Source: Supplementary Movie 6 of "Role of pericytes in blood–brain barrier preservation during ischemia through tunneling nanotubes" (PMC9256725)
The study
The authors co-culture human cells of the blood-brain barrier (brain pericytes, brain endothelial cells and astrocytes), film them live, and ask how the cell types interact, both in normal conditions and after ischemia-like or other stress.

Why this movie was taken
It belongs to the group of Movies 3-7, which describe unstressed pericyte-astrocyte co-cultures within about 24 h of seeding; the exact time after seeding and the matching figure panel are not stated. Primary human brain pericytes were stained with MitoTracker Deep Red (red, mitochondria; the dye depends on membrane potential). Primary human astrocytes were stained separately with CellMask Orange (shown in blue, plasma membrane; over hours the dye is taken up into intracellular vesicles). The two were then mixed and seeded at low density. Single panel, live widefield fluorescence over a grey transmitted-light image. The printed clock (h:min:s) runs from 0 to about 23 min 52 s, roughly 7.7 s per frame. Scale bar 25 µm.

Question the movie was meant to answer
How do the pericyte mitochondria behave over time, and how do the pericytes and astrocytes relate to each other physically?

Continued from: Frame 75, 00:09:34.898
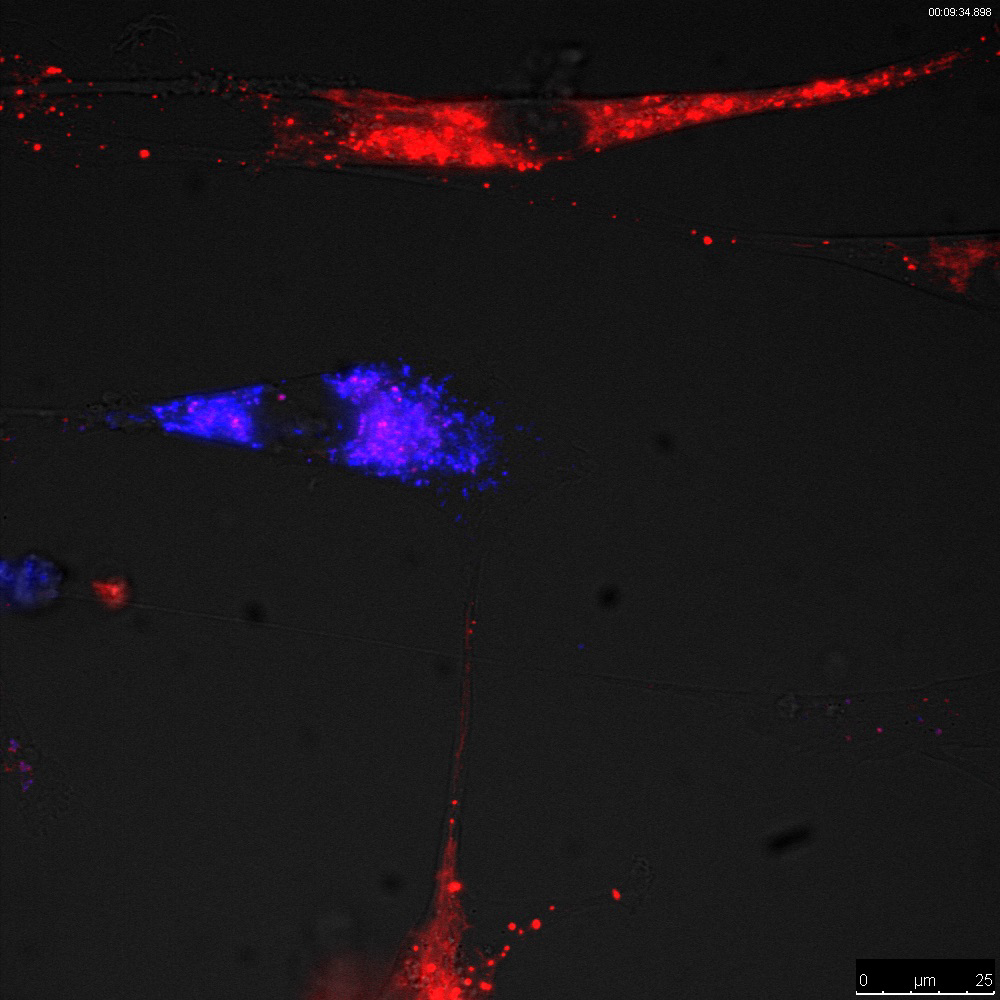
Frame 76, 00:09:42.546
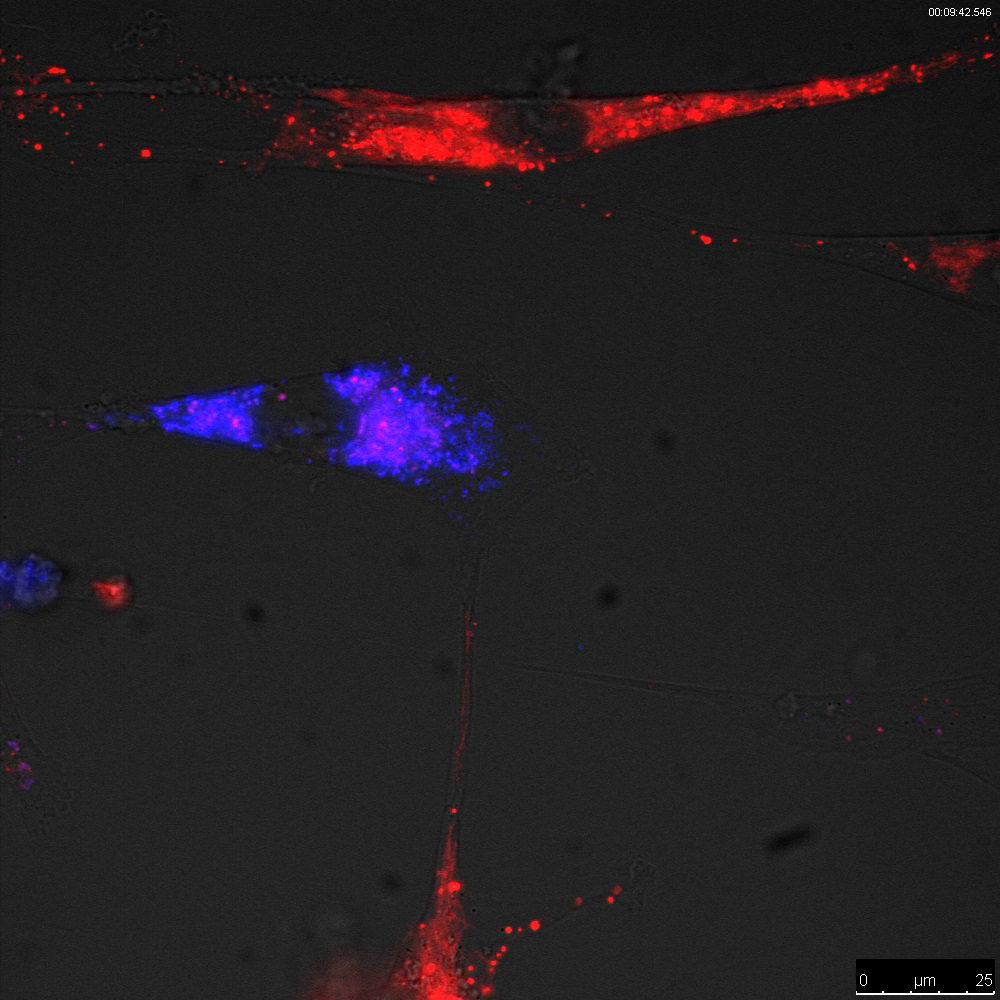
The lower pericyte's side process is still being supplied with mitochondria by what are probably microtubule motors. Its single bright tip punctum now resolves into two about 2 µm apart, so the merging I noted was either brief overlap or was followed by separation; lasting fusion looks unlikely. Behind them, a small MitoTracker punctum appears to run about 5 µm outward, roughly 0.6 µm/s, while the large one at the base hardly moves and the ruffled tip does not clearly advance. If it is the same punctum, this run is about as quick as the fast stretches between the two pericytes, though 7.6 s leaves room for mistaken identity.

Between the two pericytes, two small puncta approach each other by 1-2 µm each while the large one stays docked, so transport remains bidirectional.

The astrocyte's nucleus and doubly labelled punctum do not move, so the suggested end of its pause is unsupported. The astrocyte-facing pericyte process holds its position, and no mitochondrion crosses.

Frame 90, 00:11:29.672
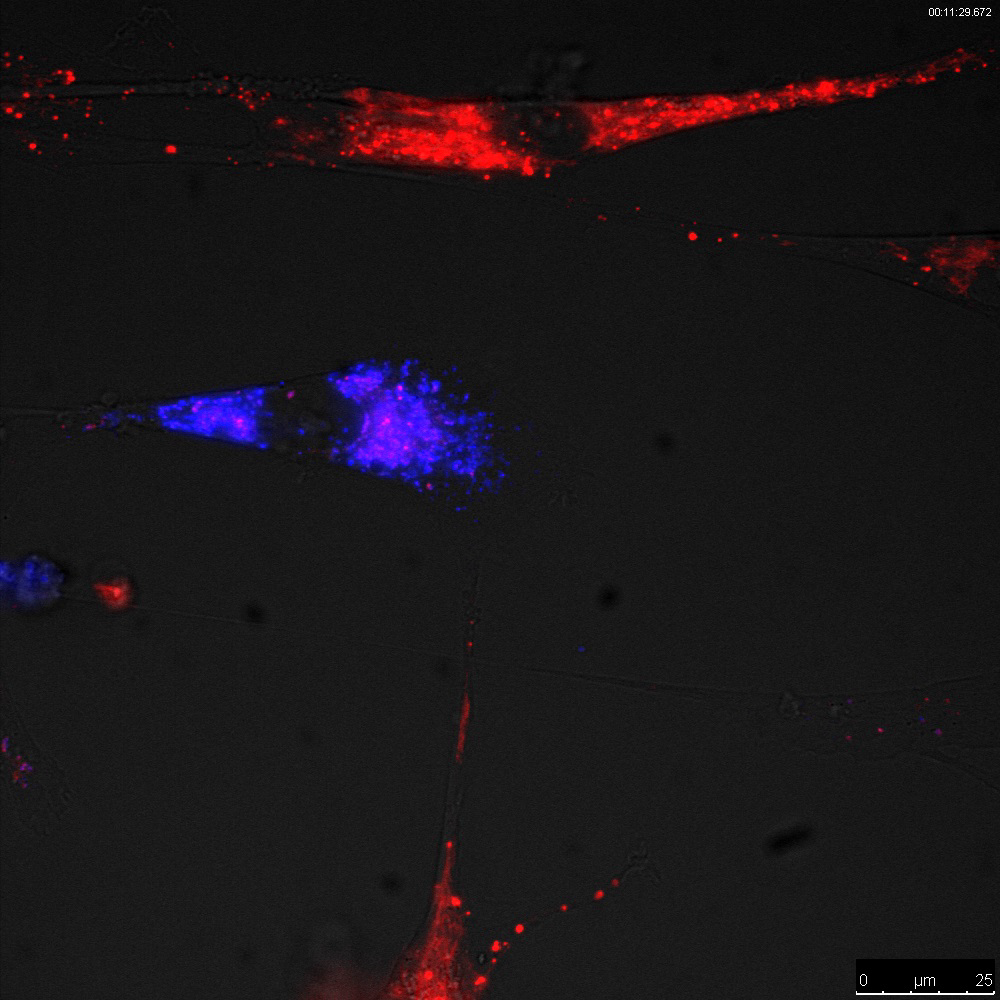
Mitochondria in both pericytes end this interval nearer their cell bodies. In the upper cell's left process, the large punctum once carried outward returns about 4.5 µm, which fits dynein-driven transport, and the edge of the dense network withdraws about as far. In the lower cell, the body itself moves another 2.5 µm away from the astrocyte, and most of the side string slips back 2-3 µm although the ruffled tip holds. In the astrocyte-facing process, the large shaft punctum and end puncta also come back 2-3 µm, so much of this shift is carriage with the cell; mid-shaft mitochondria gather into a compact thread.

As the process draws away, the link to the astrocyte is pulled into a thin, straight, taut-looking strand between the thick end of the pericyte shaft and the apex of the astrocyte's lamella, probably a retraction fibre.

The astrocyte resumes stepwise movement: its nucleus and doubly labelled punctum advance about 1-1.5 µm, but its front does not. A MitoTracker-positive punctum becomes distinct at its margin facing the lower pericyte, within about 15 s. None was seen crossing the roughly 25 µm to the nearest pericyte mitochondria, so it probably moved out from within the astrocyte. At its tail, MitoTracker and CellMask puncta jostle together without net movement.

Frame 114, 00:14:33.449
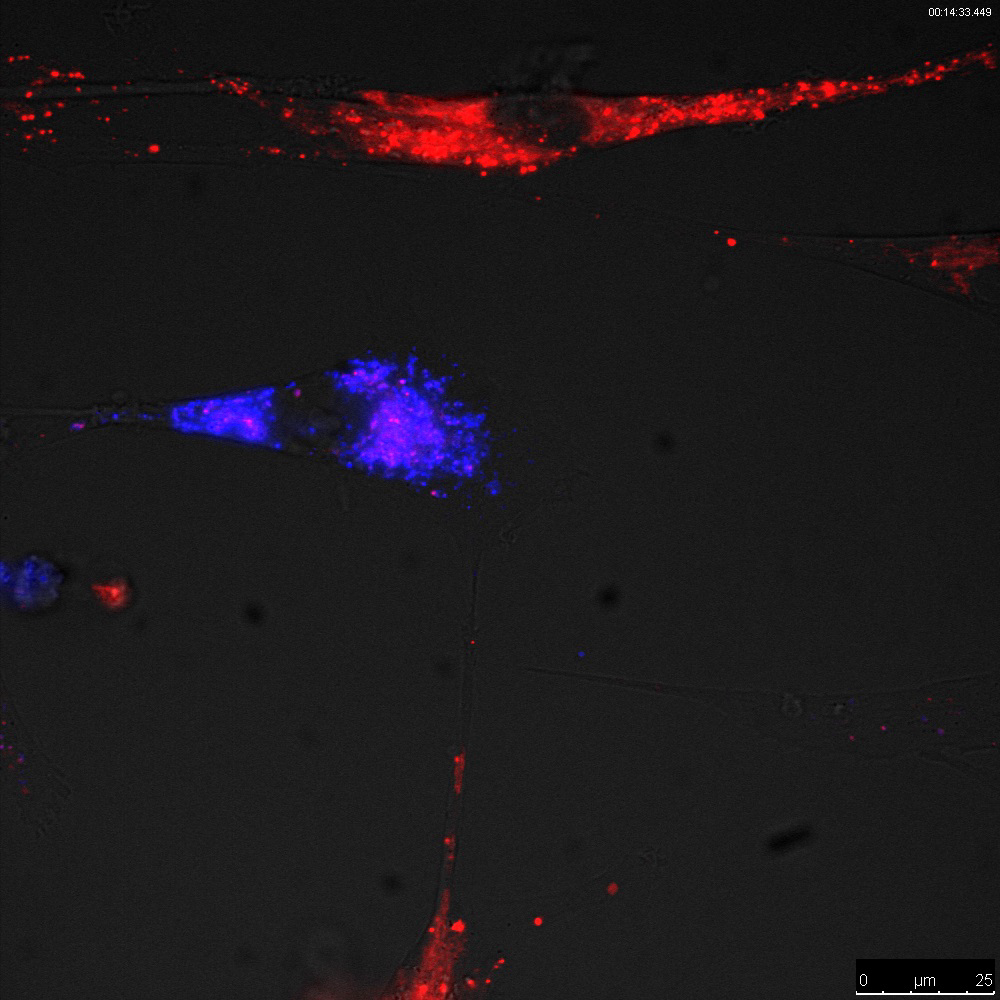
The lower pericyte pulls its contents away from the astrocyte faster than its body moves. The body shifts about 4 µm, and the large shaft punctum keeps pace, but the mid-shaft MitoTracker thread comes back about 10 µm, so contraction of the shaft or dynein must add to the pull. One punctum stays in the distal shaft. Beyond it the shaft narrows to a dark, straight fibre that ends in the tent-like apex of the astrocyte's lamella, where a CellMask punctum sits: a physical link, though not proof of adhesion.

Between the pericytes, the large punctum makes the fastest run so far: about 18 µm toward the right-hand cell in 38 s, peaking near 0.9 µm/s, then it turns and is already 11 µm back. In the side process, the basal cluster returns to the body while one large mitochondrion creeps 3-4 µm outward. The upper cell's big punctum also moves outward about 3 µm.

The neighbouring cell's filament crossing the pericyte process fades as it passes through a change from bright to dark contrast, so it is leaving or crossing the focal plane rather than withdrawing.

The astrocyte's rear advances 2-3 µm without frontal gain. From its tail, a packet carrying both labels starts moving out along the thin rear process, about 4-5 µm. No transfer is visible at the front.

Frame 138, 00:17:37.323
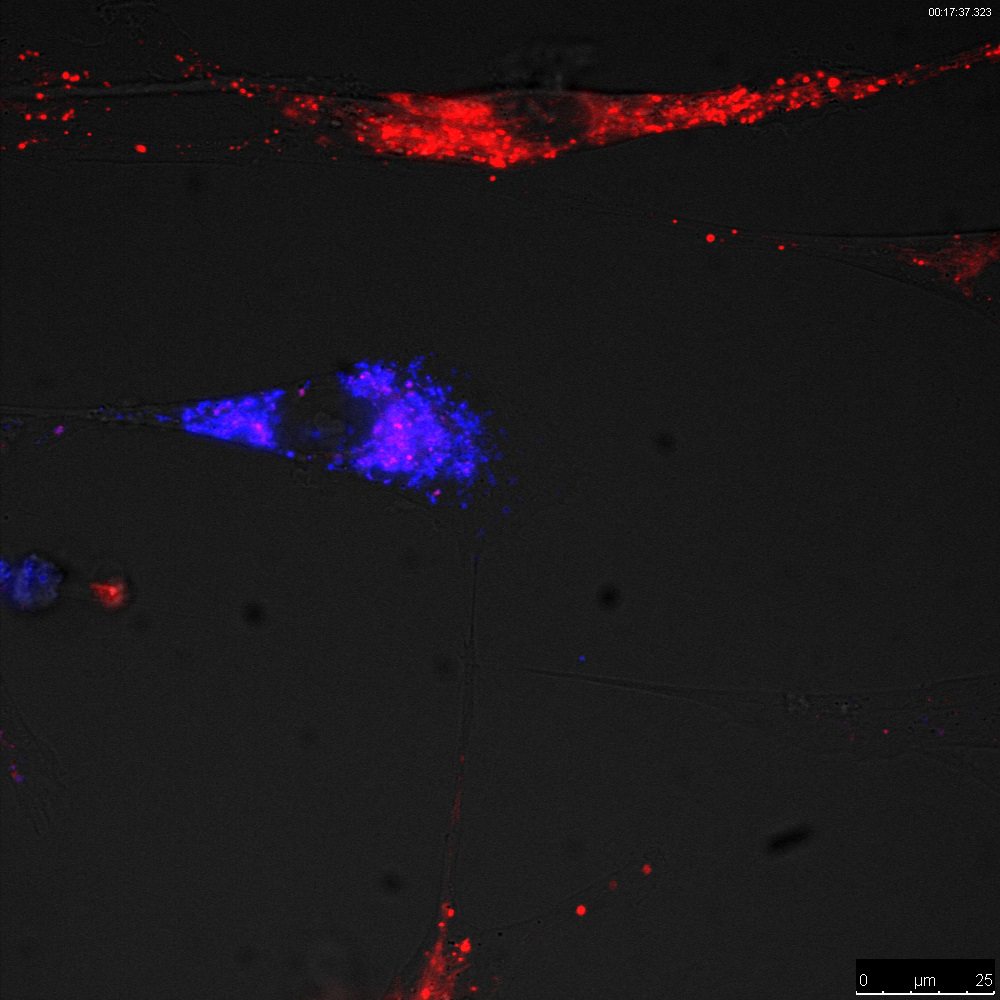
The lower pericyte keeps emptying its astrocyte-facing process of mitochondria while supplying its side process. The lone distal punctum runs back about 20 µm to the mid-shaft thread, at about 0.4 µm/s in its fastest stretch, while the cell body moves only about 3 µm. That is transport within the process, probably by dynein, rather than carriage with the cell. Puncta also collect near the base and the thread fades, yet the shaft remains. In the side process, two MitoTracker puncta advance 7-8 µm together, mostly within two minutes, then stall; the ruffled tip barely advances, so motor transport explains this better than process growth.

Between the two pericytes, the large punctum continues about 10 µm toward the upper cell, returns and backs off again, confirming that docking is temporary.

A taut fibre still joins the pericyte shaft to the apex of the astrocyte's lamella, where CellMask puncta lie. The astrocyte's front does not move toward the pericyte, so any pull through the fibre is too weak to drag it. The astrocyte's rear advances about 2 µm. Behind it, the doubly labelled packet moves about 4 µm farther out along the thin rear process, away from the cell. Its marginal MitoTracker punctum stays put, and nothing crosses along the fibre.

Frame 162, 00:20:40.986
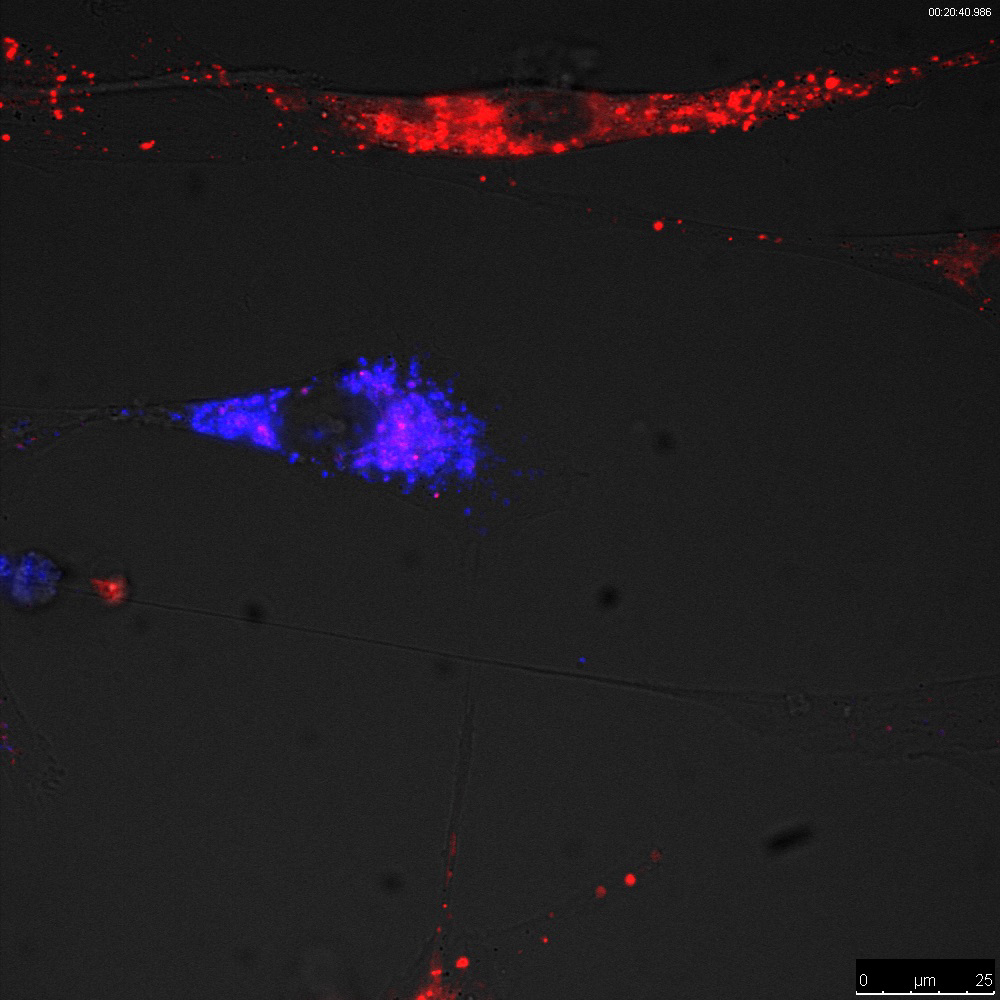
The lower pericyte's link to the astrocyte is weakening as the cell draws away. The thick end of its shaft withdraws about 5 µm, the fibre beyond it grows fainter, and the apex of the astrocyte's lamella and its CellMask puncta fall back several micrometres toward the astrocyte. The body moves another 4 µm, while the mitochondrial thread slips back about 10 µm, leaving the distal shaft without visible mitochondria but some still in its proximal part.

Transport elsewhere keeps its own direction in each branch, probably through local control of kinesin and dynein. In the side process, the large MitoTracker punctum advances about 9 µm, mostly in one 30-40 s run, while smaller puncta follow. Between the two pericytes, the large punctum creeps about 11 µm toward the upper cell, then backs off nearly 2 µm.

The neighbouring cell's filament is again visible along its full length, now dark, running straight across to the rounded bodies beyond, so it had only lost contrast.

The astrocyte's rear advances just over 1 µm. The doubly labelled packet continues out along the rear process and breaks into smaller pieces near other labelled puncta at the edge of view, so it leaves the tail rather than entering the cell. The marginal MitoTracker punctum stays put.

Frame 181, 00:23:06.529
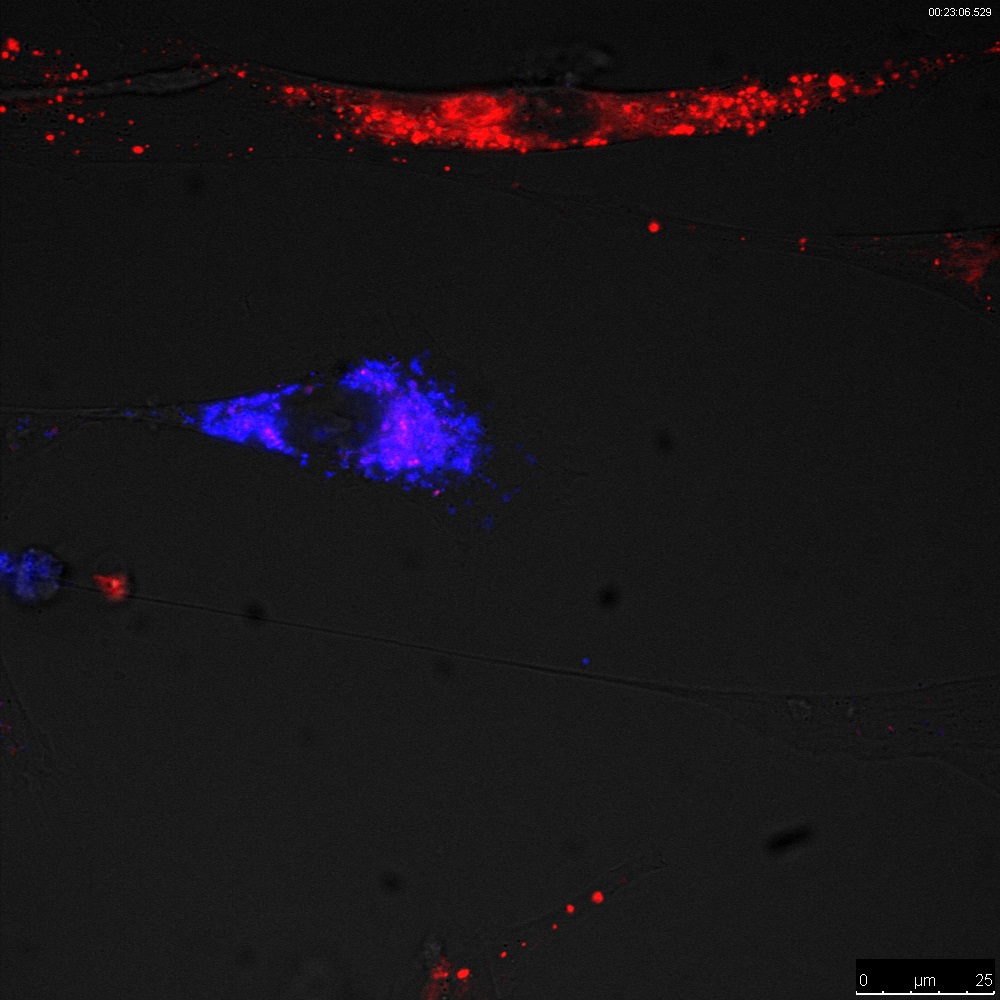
The lower pericyte loses its astrocyte-facing process in about a minute. The thick shaft had been receding slowly; then, from about 21:35 to 22:28, its end runs back roughly 27 µm, averaging 0.5 µm/s and peaking near 0.8, and piles up as a crumpled, ruffled stub at the cell body. The end tapers and leaves a very faint thin strand along its old path, so it probably slid back off a retraction fibre by contraction once its adhesions gave way, rather than snapping. In fibroblasts, abrupt retraction of a narrow trailing edge is normal (PMC10881163), and this process trails a body that is moving away. The distal shaft had already lost its mitochondria, but those in its proximal part are swept back with the collapsing membrane.

The neighbouring cell's filament shows no kink, arguing against firm attachment at the crossing. The side process keeps its ruffled tip, but its large punctum moves 6 µm back, so supply reverses. Between the pericytes, the large punctum wanders about 3 µm and nearly returns.

The astrocyte's rear creeps 1-2 µm forward. Its lamella shows no jerk and keeps a short spike where the fibre joined it, so the link carried little tension by then. No mitochondrion crosses.

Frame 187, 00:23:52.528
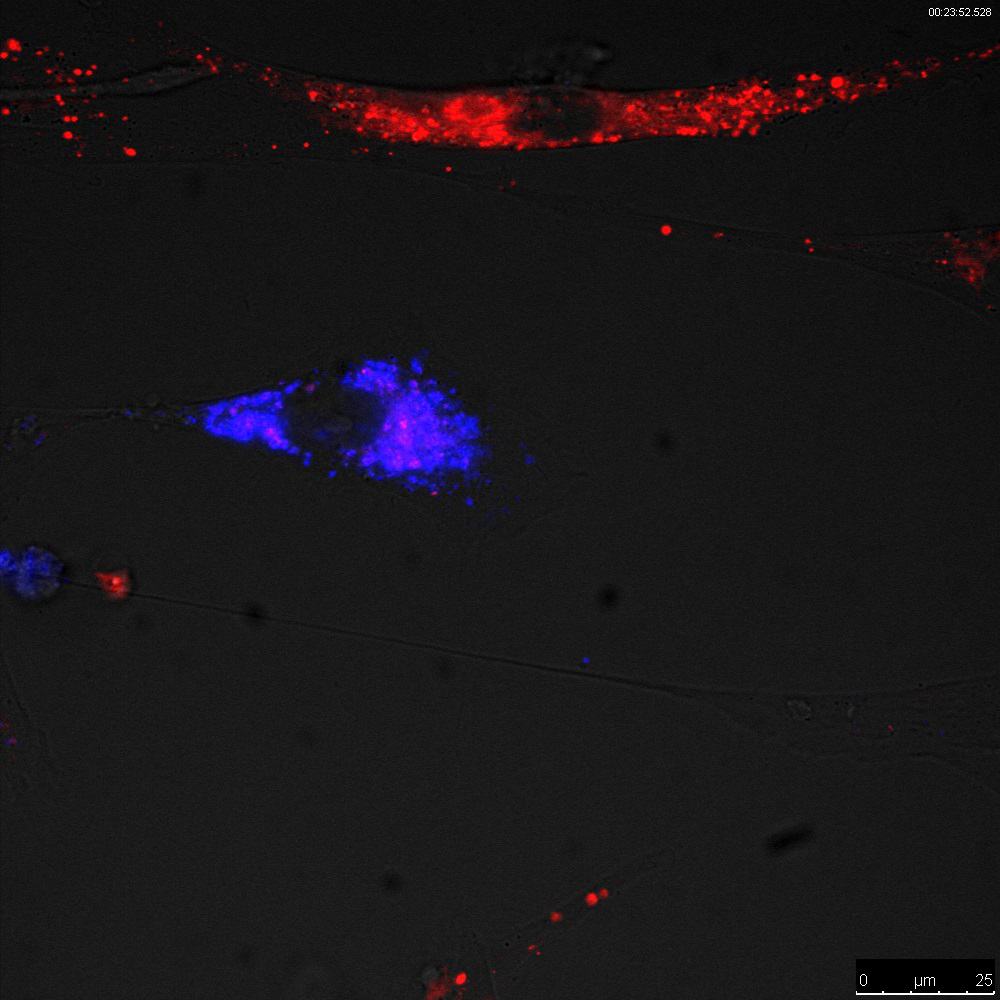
The lower pericyte keeps absorbing its collapsed process: the ruffled stub sinks about 5 µm further into the cell body, much slower than the collapse, so active retraction probably finishes the job. Its side process remains, and the supply reversal I noted does not persist there. A trailing MitoTracker punctum catches the large one near the tip and overlaps it, then two are distinct again with the smaller ahead. It may have overtaken, since the puncta no longer lie in single file, but fusion and fission cannot be excluded.

Between the two pericytes, the large punctum creeps 2 µm rightward. In the upper cell's left process, some mitochondria gather toward the nucleus while others shift outward.

The astrocyte hardly moves, though its thin front is faintly visible ahead of its vesicles, facing cleared substrate. Its marginal MitoTracker punctum stays put. Over 24 minutes, transport within pericytes is clear and nothing crosses at the front link. At the astrocyte's tail, MitoTracker puncta came and went along a thin process of unknown owner, so exchange there is possible but unproven, and the astrocyte's own MitoTracker signal remains of unknown origin.

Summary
Pericytes distribute mitochondria by stop-and-go transport, probably kinesin and dynein working on microtubules. MitoTracker puncta in the processes run both ways, often near 0.4 µm/s and up to about 0.9, pause and reverse, while the dense perinuclear network largely stays put (opposing runs at 08:41; an 18 µm run and return around 14:00).

From about 03:20 the lower pericyte moves its whole body away from the astrocyte, near 1 µm/min, so its astrocyte-facing process becomes a trailing one. Much of the mitochondrial retreat there is carriage with the cell, with added transport: a distal punctum runs 20 µm back by about 16:40. The thick shaft recedes, drawing out a thin fibre, then collapses between about 21:35 and 22:28. Its side process repeatedly gains and loses mitochondria, with little growth after 08:41.

The astrocyte moves its nucleus about 8-10 µm and its rear about 12 µm in steps, while its vesicle-rich front loses 2-3 µm, so this is rear catch-up rather than whole-cell advance.

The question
The movie answers the first half clearly: pericyte mitochondria move bidirectionally and intermittently, and one branch can empty while another stays supplied (00:07, 08:41, 14:33, 17:37, 23:52).

On the second half, the astrocyte's thin lamella tapers onto the pericyte tip from the start, and by 11:30-17:37 a straight fibre joins the two, with CellMask puncta at its base. Physical association is therefore likely, but widefield imaging does not prove adhesion; the link fades by 20:41 and the process is gone by 23:52. Pericytes also appear linked by a mitochondria-bearing thin process. No mitochondrion crosses at this front link. At the astrocyte's tail, a MitoTracker punctum arrives along a thin process (about 03:10-05:45), sits by CellMask vesicles, and a packet with both labels later moves out (about 13:20-20:41). Whether this is exchange with a pericyte or traffic in the astrocyte's own process is open. MitoTracker puncta in the astrocyte from 00:00 could be earlier transfer or leaked dye, since MitoTracker can move between cells without mitochondria (PMC13030966).

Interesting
1. The distal astrocyte-facing process loses its mitochondria minutes before it collapses, while the proximal ones are swept back with it. Losing local ATP or calcium buffering might weaken adhesion, but a cell walking away would empty and detach its trailing process anyway. Test: anchor mitochondria in the process optogenetically, with microtubule and adhesion reporters.

2. The faint cell at the right, and a lamella beyond the rounded bodies at the left, carry sparse MitoTracker and CellMask puncta, some doubly labelled. They may have acquired material from both cell types, or be poorly stained and contaminated by free dye. I am confident of the signals, not their origin; the same doubt covers the traffic at the astrocyte's tail. Test: genetically encoded mitochondrial tags, single-dye controls and conditioned-medium controls.

3. The upper pericyte's mitochondria look more separate and rounded by 17:37 and 23:52 than at the start. This could mean fission or swelling from light and dye stress, which would affect the claim of unstressed behaviour; thinning of the cell or focus change could look similar. Confidence is low to moderate. Test: compare unilluminated neighbours, reduce the light dose, image in 3D and inhibit Drp1.

